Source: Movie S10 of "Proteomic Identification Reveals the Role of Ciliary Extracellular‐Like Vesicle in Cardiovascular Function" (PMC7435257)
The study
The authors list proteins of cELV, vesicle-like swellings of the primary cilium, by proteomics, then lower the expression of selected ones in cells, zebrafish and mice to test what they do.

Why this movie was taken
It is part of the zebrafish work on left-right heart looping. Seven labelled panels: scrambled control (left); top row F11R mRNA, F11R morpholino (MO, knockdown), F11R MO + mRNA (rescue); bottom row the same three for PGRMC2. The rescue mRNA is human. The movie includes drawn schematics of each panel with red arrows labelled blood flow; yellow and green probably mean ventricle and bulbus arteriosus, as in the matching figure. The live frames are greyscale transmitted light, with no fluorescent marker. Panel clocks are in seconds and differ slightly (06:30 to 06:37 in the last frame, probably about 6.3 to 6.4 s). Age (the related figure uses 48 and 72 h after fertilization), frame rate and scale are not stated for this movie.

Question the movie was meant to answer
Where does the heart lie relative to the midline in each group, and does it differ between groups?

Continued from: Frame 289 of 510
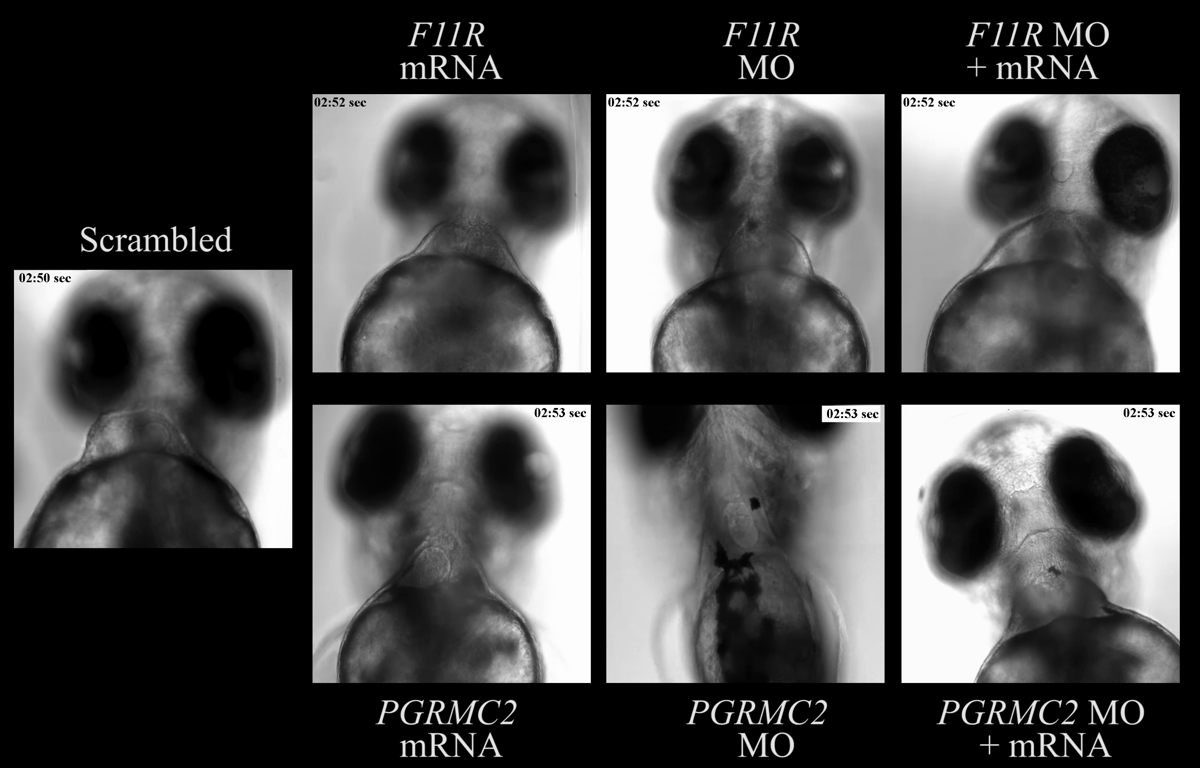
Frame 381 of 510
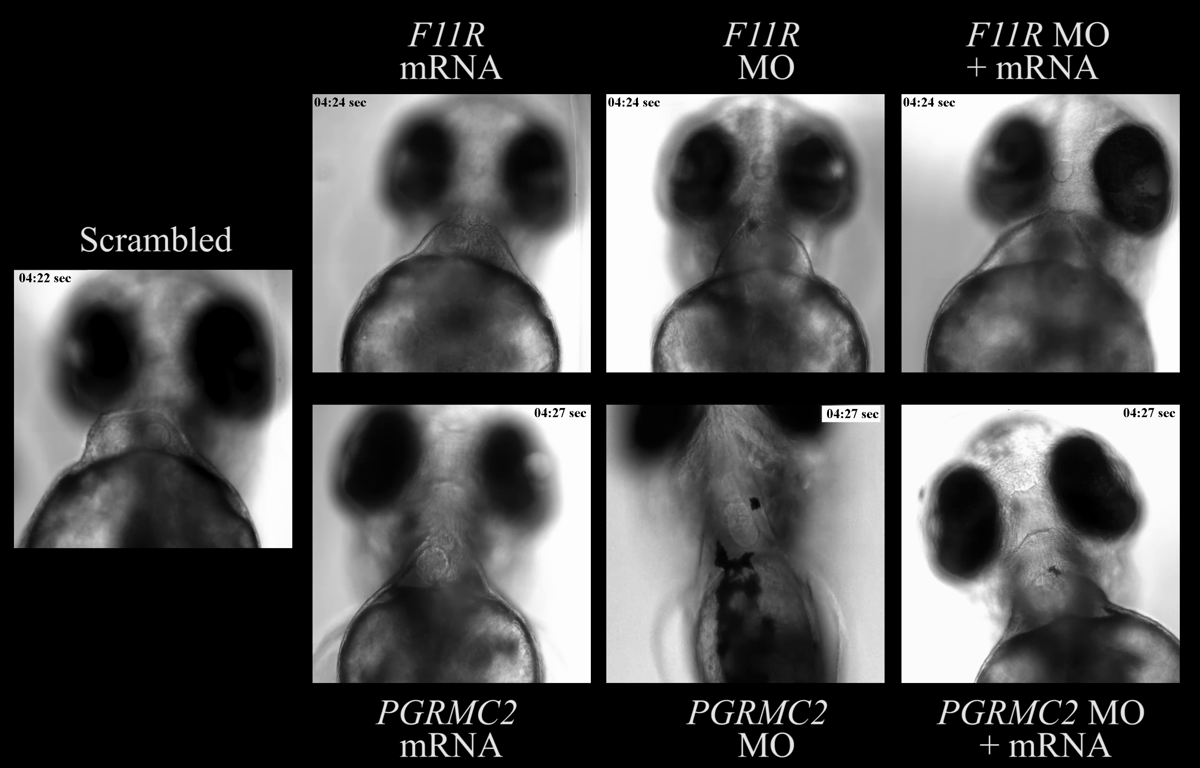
The PGRMC2 knockdown embryo makes a sudden paired eye movement: within two or three frames (clock about 03:34 to 03:37) one eye swings further into view and the other withdraws, and both largely hold the new position. The oval heart, throat and pigment cells stay in place, so the eyes rotated within the head and the body did not drift. This looks like a saccade, which needs working eye muscles and brainstem control, and it argues against gross developmental delay as the reason for the central heart. No such step appears in the other embryos.

The knockdown heart keeps its rhythm through the eye movement, widening eight times while the rescue beats between five and six times and the control about five. The oval again narrows slowly and widens abruptly, with its forward band brightening late in each squeeze, so ventricle followed by outflow tract remains the best reading.

In older zebrafish generally, ventricle and bulbus can look nearly in line from below even in normal hearts, so the missing evidence is where the atrium lies.

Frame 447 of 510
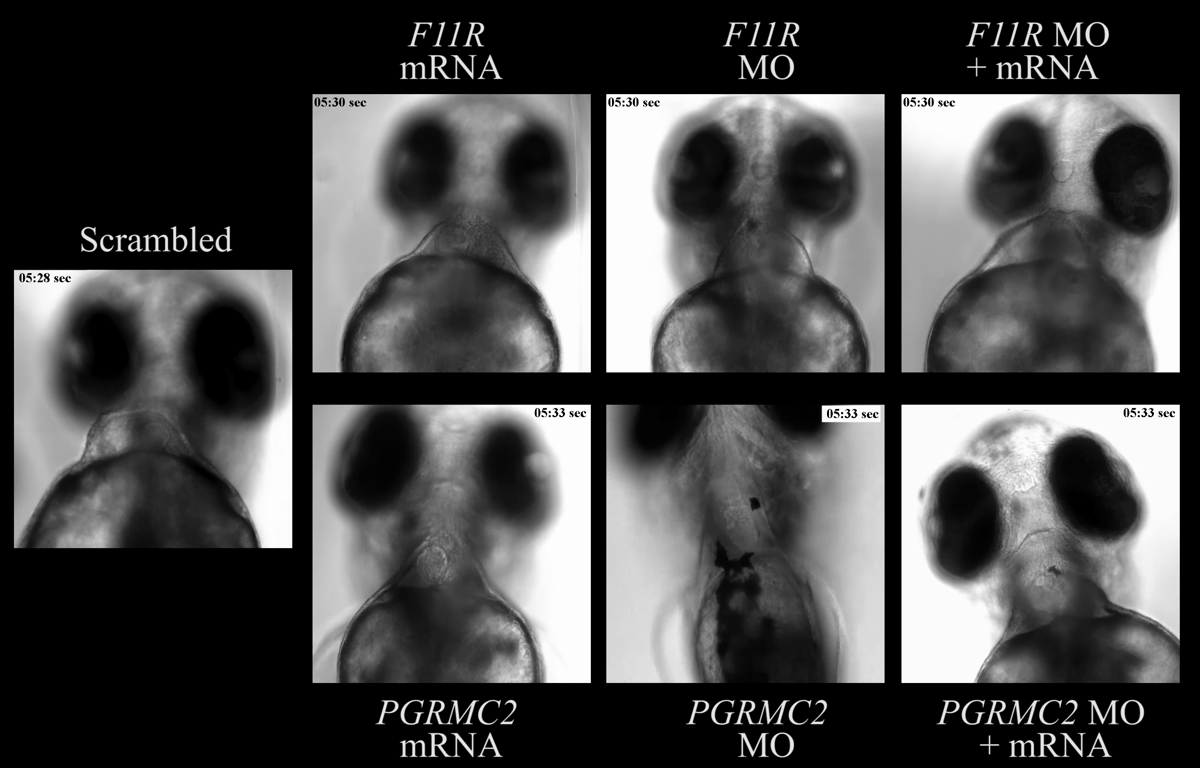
The hearts beat on from the same places for another 1.1 s of clock time: the PGRMC2 knockdown widens six times, the rescue beats four and the control between three and four. The knockdown's faster rhythm is therefore steady, and each squeeze still narrows the oval by roughly a quarter while its pigment cells stay still.

In the scrambled control, one chamber brightens briefly as it clears and its neighbour's wall swings outward at the same moment. Repeated every beat, this is two chambers filling and emptying in turn. F11R knockdown and F11R rescue show the same order of chambers, which agrees with the authors' normal score. In F11R mRNA the order looks mirrored, but a view from the other side would do the same, and the viewing side is not stated.

Looping takes hours, so these seconds show only its outcome. With one embryo per group, they cannot show how often the knockdown heart stays central, or how reliably human mRNA corrects it.

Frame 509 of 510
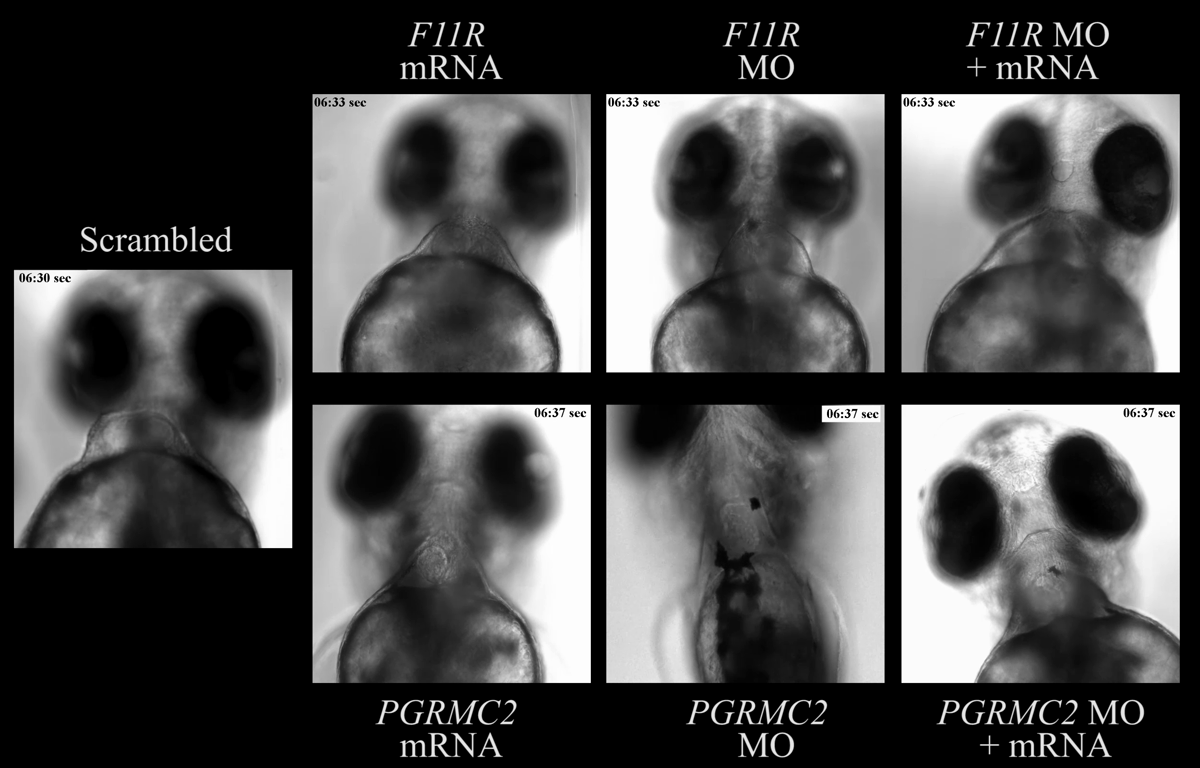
The hearts keep their places to the end, the PGRMC2 knockdown beating between five and six times in the last second of clock time and the rescue and control between three and four. In the knockdown the oval squeezes narrow and springs wide once more just before the final frame. Repeated motion against fixed skin landmarks fits muscle contracting in place.

The human mRNA probably lacks the zebrafish morpholino's target sequence, so it could restore PGRMC2 protein despite the knockdown. A corrected heart would then point to loss of PGRMC2 rather than morpholino toxicity. The rescue's two areas beating side by side fit a looped heart better than the knockdown's lengthwise one, but its tilt prevents a clear reading of left. The F11R hearts, with two alternating chambers to the end, agree with a looped arrangement whether or not F11R was lowered. The cause of the central heart remains open: cilia and Nodal signals are not shown, and neither knockdown's protein level is measured here.

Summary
The zebrafish heart forms as a midline tube, jogs left at about 24 hours and loops at about 36 hours under laterality cues from Kupffer's vesicle (PMC3931453). These seconds show only the outcome.

Frames 1 to 117 are drawings; live embryos run from frame 118 (00:00) to the end (06:30 to 06:37). The clocks advance 60 counts per second, about 6.5 s, but probably run fast: the same control embryo in the paper's Movie 9 beats about 2.0 times per second by that movie's clock, against 3.4 here. The sequence may therefore cover about 11 s.

All seven hearts beat regularly in place. The control and the three F11R hearts each show two chambers side by side, filling and emptying in turn. The PGRMC2 knockdown shows a mottled oval, probably ventricle, that narrows slowly by about a quarter and widens abruptly. A smooth band ahead of it, probably bulbus arteriosus, brightens late in each squeeze. The PGRMC2 mRNA heart is mainly one round chamber; the rescue has a round chamber with a second moving area beside it. Individual blood cells were not followed.

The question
The movie answers this partly. The drawings place the heart left in six groups and in the middle only in the PGRMC2 knockdown. The live embryos support a difference in arrangement: control and F11R hearts spread across the body axis, whereas the knockdown's beating tissue lies lengthwise between the eyes, about 1.7 times longer than wide. Midline position alone does not separate the groups, because the PGRMC2 mRNA chamber is also nearly central. The knockdown's atrium is not seen, and ventricle and bulbus can look in line from below in normal older fish. With one embryo per group, tilted views and an unstated viewing side, neither frequency, true left-right side nor rescue can be established.

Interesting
First, the knockdown heart is the fastest, with 34 beats in the live sequence against about 24 in the rescue and 22 in the control. Corrected by Movie 9's clock, and if all panels were sped up equally, that is about 3.1, 2.2 and 2.0 per second. Lowering PGRMC2 did not slow this pacemaker, but age or temperature could explain the difference. Stage-matched siblings filmed at known speed would test it.

Second, the knockdown embryo has a narrow yolk, large melanophores, a mesh-like ventricle wall and a sudden paired eye movement (03:34 to 03:37). Together these suggest an older embryo than the others, so stage may be confounded with treatment; gross delay is unlikely. Siblings imaged from the same side at the same hour would separate these.

Third, the abruptly widening, well-outlined chamber lies on the opposite side of its partner in F11R mRNA compared with the control, F11R knockdown and F11R rescue. A view from the other side is likelier than a reversed heart. An atrial and ventricular reporter, with the back of the embryo marked, would settle the side in every group.

